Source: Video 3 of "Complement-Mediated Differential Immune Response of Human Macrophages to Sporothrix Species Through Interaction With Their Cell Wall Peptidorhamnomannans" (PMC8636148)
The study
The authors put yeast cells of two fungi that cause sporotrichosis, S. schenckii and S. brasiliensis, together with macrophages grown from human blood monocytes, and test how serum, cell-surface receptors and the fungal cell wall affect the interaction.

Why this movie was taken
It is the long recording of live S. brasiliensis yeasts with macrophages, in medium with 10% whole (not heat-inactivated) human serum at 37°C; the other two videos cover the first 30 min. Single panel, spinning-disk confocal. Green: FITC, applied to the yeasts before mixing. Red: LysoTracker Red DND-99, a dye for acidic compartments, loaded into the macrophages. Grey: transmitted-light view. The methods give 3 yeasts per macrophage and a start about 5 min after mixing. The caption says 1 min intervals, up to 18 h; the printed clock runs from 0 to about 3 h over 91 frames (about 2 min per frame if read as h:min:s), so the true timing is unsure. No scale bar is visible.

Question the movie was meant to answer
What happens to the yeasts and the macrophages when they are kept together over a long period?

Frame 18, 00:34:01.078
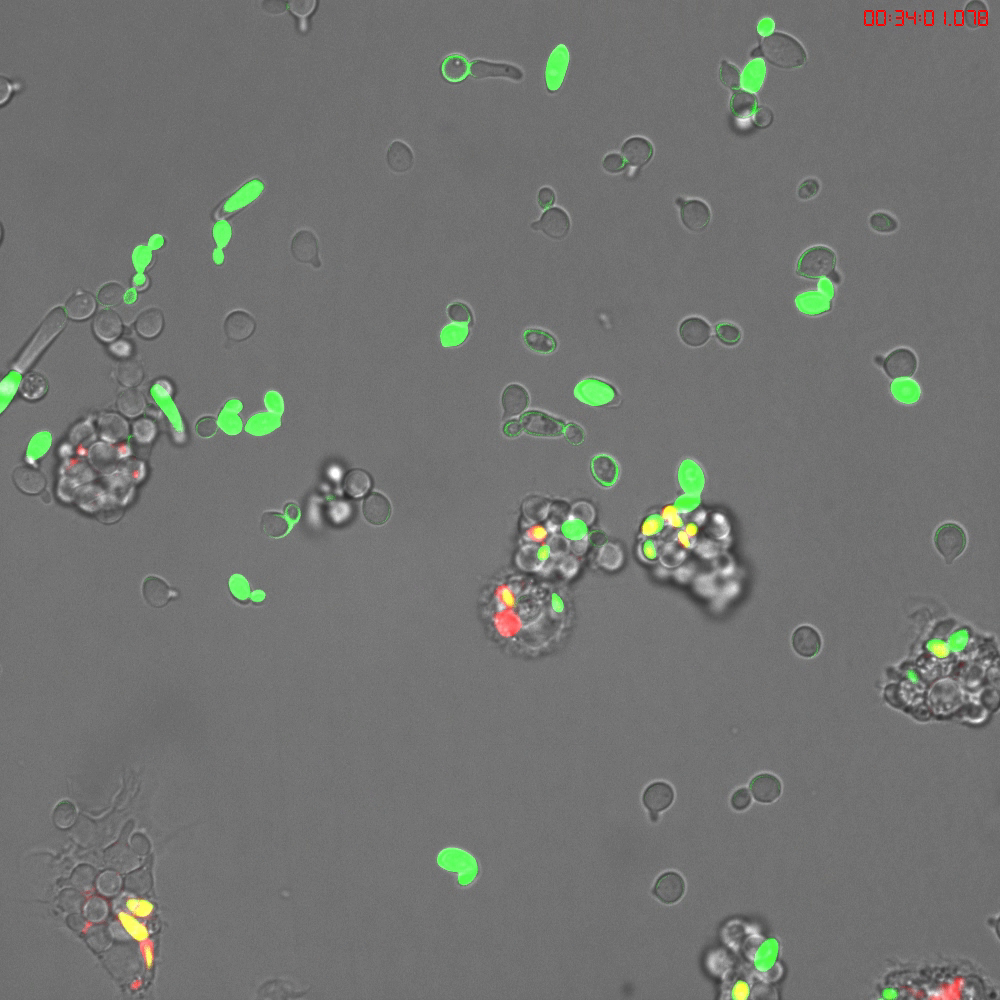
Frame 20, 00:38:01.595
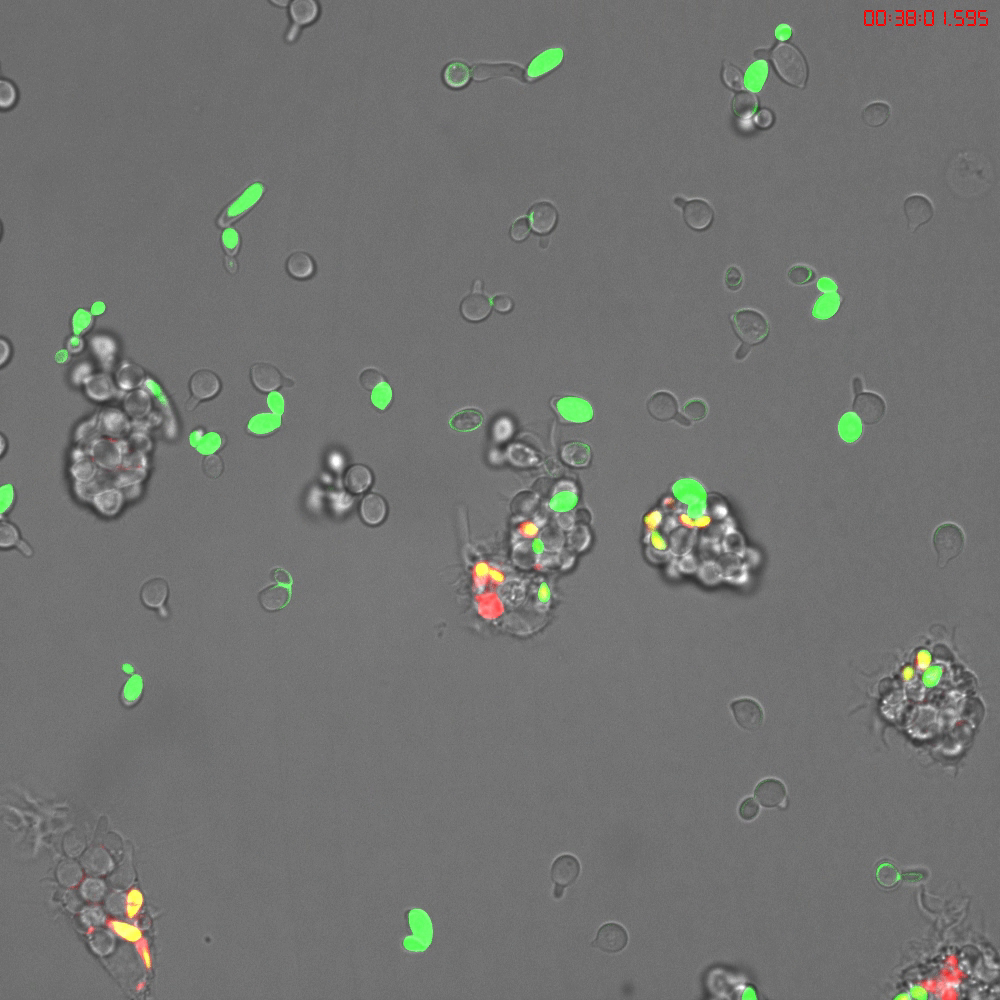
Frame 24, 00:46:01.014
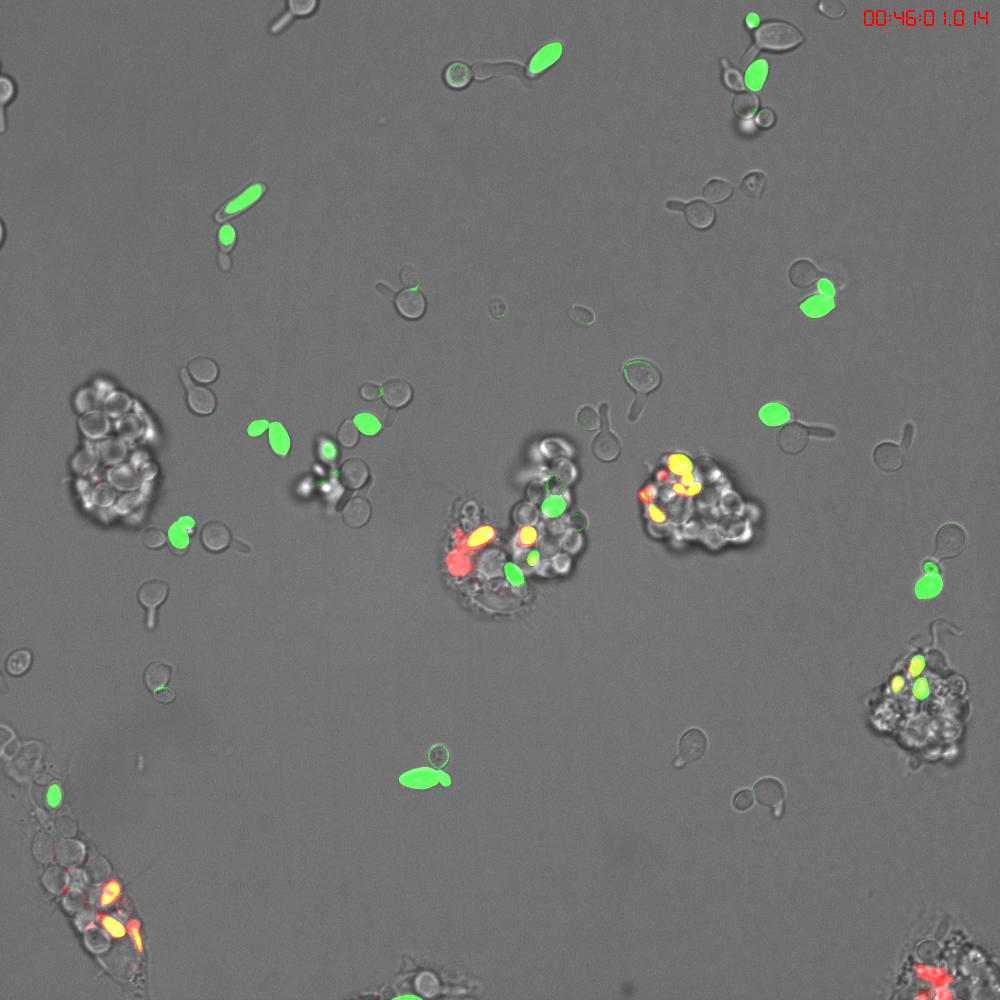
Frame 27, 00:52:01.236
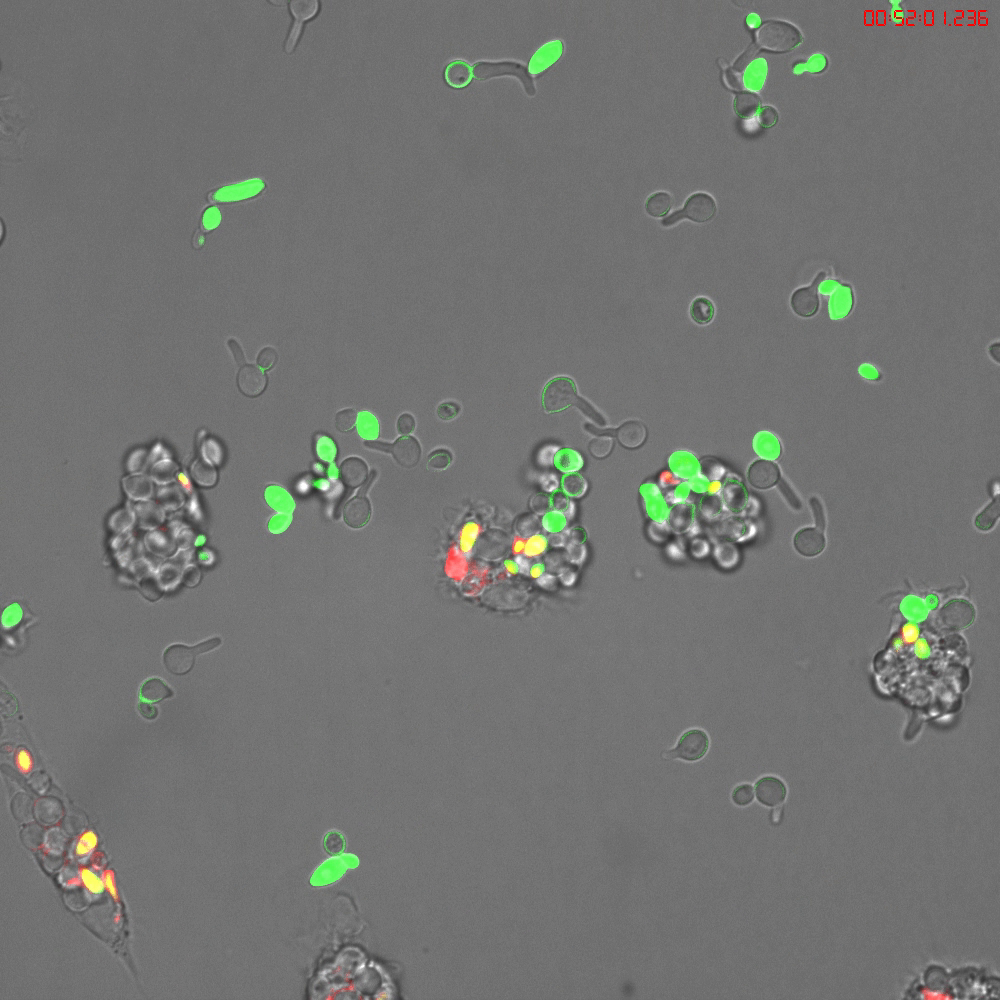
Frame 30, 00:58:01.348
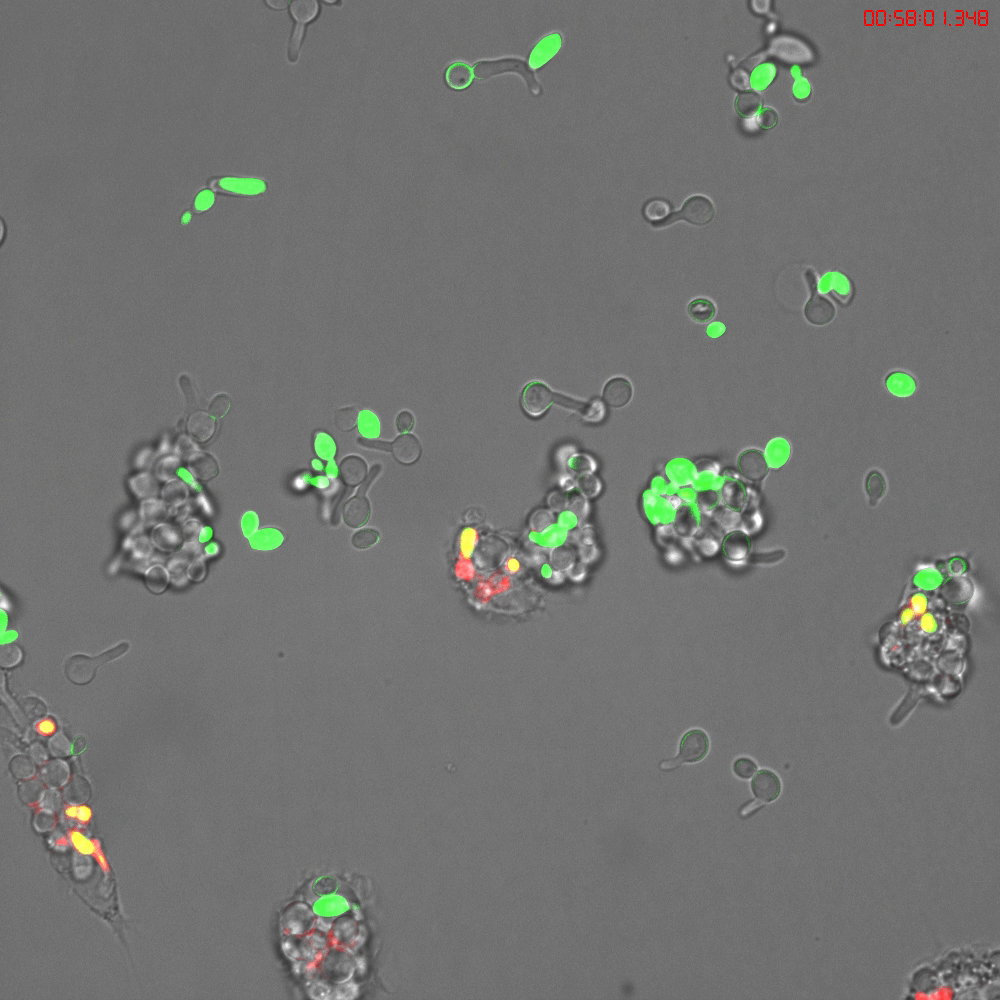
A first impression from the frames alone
Near-uniform switch of growing S. brasiliensis from yeast to filaments at a stated 37°C. Seen: blunt outgrowths appear on many free yeasts from about 00:22-00:26, become tubes by 00:46-00:58 and long filaments by 03:00. FITC stays on the mother walls. Yeasts touching no macrophage filament as well, so host contact is not required. Established: 37°C usually favours the yeast form. Inference: serum, medium, CO2 or a stage cooler than stated triggers germination, and filamentation rather than budding drives the overgrowth.

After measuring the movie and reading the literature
Free yeasts sprout filaments without touching macrophages
In this one movie, 11 of 12 free yeasts with little or no dye carried a tube at 70 minutes on the printed clock without being held by a macrophage, while none of about 10 brightly dye-filled free yeasts did, and the cause, the true timing and even the species could not be tested.

What could not be tested comes first. No recording here has yeasts alone, without serum, or at a logged temperature, and Videos 1 and 2 end too early to serve as controls. The trigger, the true timing and the species are therefore open.

The filaments are real. Free yeasts show small outgrowths by 24-30 min on the printed clock, tubes by 40-52 min and long filaments by the end. About 20 of 28 free rim-stained or unstained yeasts had a nub or tube at 38 min, and 11 of 12 at 70 min. These are snapshots of one field, counted by one reader, and cells drift out between them. Three free cells extended at about 2.3-2.5 pixels per frame. Ongoing contact with a macrophage is thus not needed. Substances released by macrophages, or an earlier brief contact, are not excluded.

The switch is not uniform. None of about 10 free yeasts filled with bright dye had a clear tube of its own, and some stayed tubeless to the end. They may be dead or leaky cells; no viability dye was used. Counting germination from the green signal would mostly score cells that do not grow.

The timing is puzzling. S. schenckii yeasts under conditions chosen to induce filaments first show tubes at 6 h, and all do by 12 h. S. brasiliensis germlings are made from conidia in 11-12 h at 28°C, and its yeasts stay yeast at pH 7.8 and 37°C. The source paper's own stained cells at 18 h, in a different medium, are still mainly small oval yeasts. Two readings could reconcile this. The clock may be wrong, since the caption claims up to 18 h; growth would then be about 1.5-2 rather than 9-12 micrometres per hour, on an indirect scale. Or the fungus may not be S. brasiliensis: Candida albicans makes tubes within an hour in serum and has been filmed with a nearly identical protocol. Against that, the label says otherwise, Video 2 has similar round yeasts, and growth here is slower than in that Candida report. I put a different or mixed organism at 0.25-0.3.

The paper already reports germination in this movie, but as an event inside macrophages. What remains new is that free yeasts do it too. This does not refute germination inside cells; it weakens the movie as evidence that macrophages cause it. Decisive tests are file metadata, sequencing of the stock, and yeasts alone in this medium with and without serum at a logged 37°C.

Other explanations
1) Clock wrong, real length nearer the captioned 18 h (12 min/frame). FOR: onset about 2-4 h, growth 1.5-2 micrometre/h, nearer Sporothrix. AGAINST: overlay has second-level jitter like acquisition stamps; macrophage shapes change modestly between successive frames, judged by eye only. About 0.3; overlaps with others. 2) Fungus is not S. brasiliensis (mislabelled or contaminated, e.g. Candida albicans). FOR: tubes within an hour in serum; C. albicans reaches 15 and 32 micrometre at 1 and 2 h; near-identical assay and imaging from the Aberdeen Candida work; source Figure 1A shows mainly small oval yeasts at 18 h, though in a different medium. AGAINST: label; round yeasts of similar size in Video 2; growth here slower than in a check. About 0.25-0.3; inference from appearance, not shown. 3) Stage cooler than 37°C. FOR: favours mould growth. AGAINST: stated 37°C; S. schenckii still took 6 h at 25°C. About 0.1. 4) Macrophage contact needed. AGAINST: 11 of 12 free cells with tubes. About 0.05-0.1, allowing for untraced earlier contact. 5) Cells already committed: one short tube and a few elongated cells are present at frames 1-11. About 0.15. 6) Optical artefact: rejected.

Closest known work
Nearest: PMC8636148 (opened, source) already states germination in this very movie, inside macrophages. Left as new: that 11 of 12 free yeasts also have tubes, the early printed time, and the non-germinating dye-filled class. PMC2242797 (opened): S. schenckii yeast to germ tube, pH 4, 25°C, first at 6 h, all at 12 h; same transition, slower, cooler, no serum. PMC5423980 (opened): S. brasiliensis germlings from conidia, pH 4.5, 28°C, 11-12 h; yeasts nearly 100% yeast-like at pH 7.8, 37°C. PMC5903669 (opened): S. brasiliensis yeasts with human macrophages in DMEM and serum, 1 h; no filamentation in passages read. PMC4324242 (opened): C. albicans hyphae grow equally well outside and inside phagosomes of cell lines, near-identical imaging; different species, closest visual match. PMC3305454 (opened): same assay with C. albicans. PMC6952941 (opened): C. albicans in human serum, 37°C. PMC8948913 (opened): review, yeast at 37°C, hyphae cooler. PMC4335504, PMC12030348 (search result openings only): dimorphism and its stimuli, the second naming CO2, pH and nitrogen. No paper on S. brasiliensis filaments in serum at 37°C found in 10 title/abstract searches; weak evidence of absence.

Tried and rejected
Automatic tube length fails in about half the frames for cell A, and in frames where cells touch; only consistent outlines and eye-read crops were used. Automatic Video 2 scale-bar detection failed; read by eye. Frame-difference timing against Videos 1-2 was uninformative: different zoom and unknown step. Foreground fraction was uninformative as cells leave the field. A search on hyphae in tissue was refused at the search limit. 'Near-uniform' was rejected for dye-filled cells.

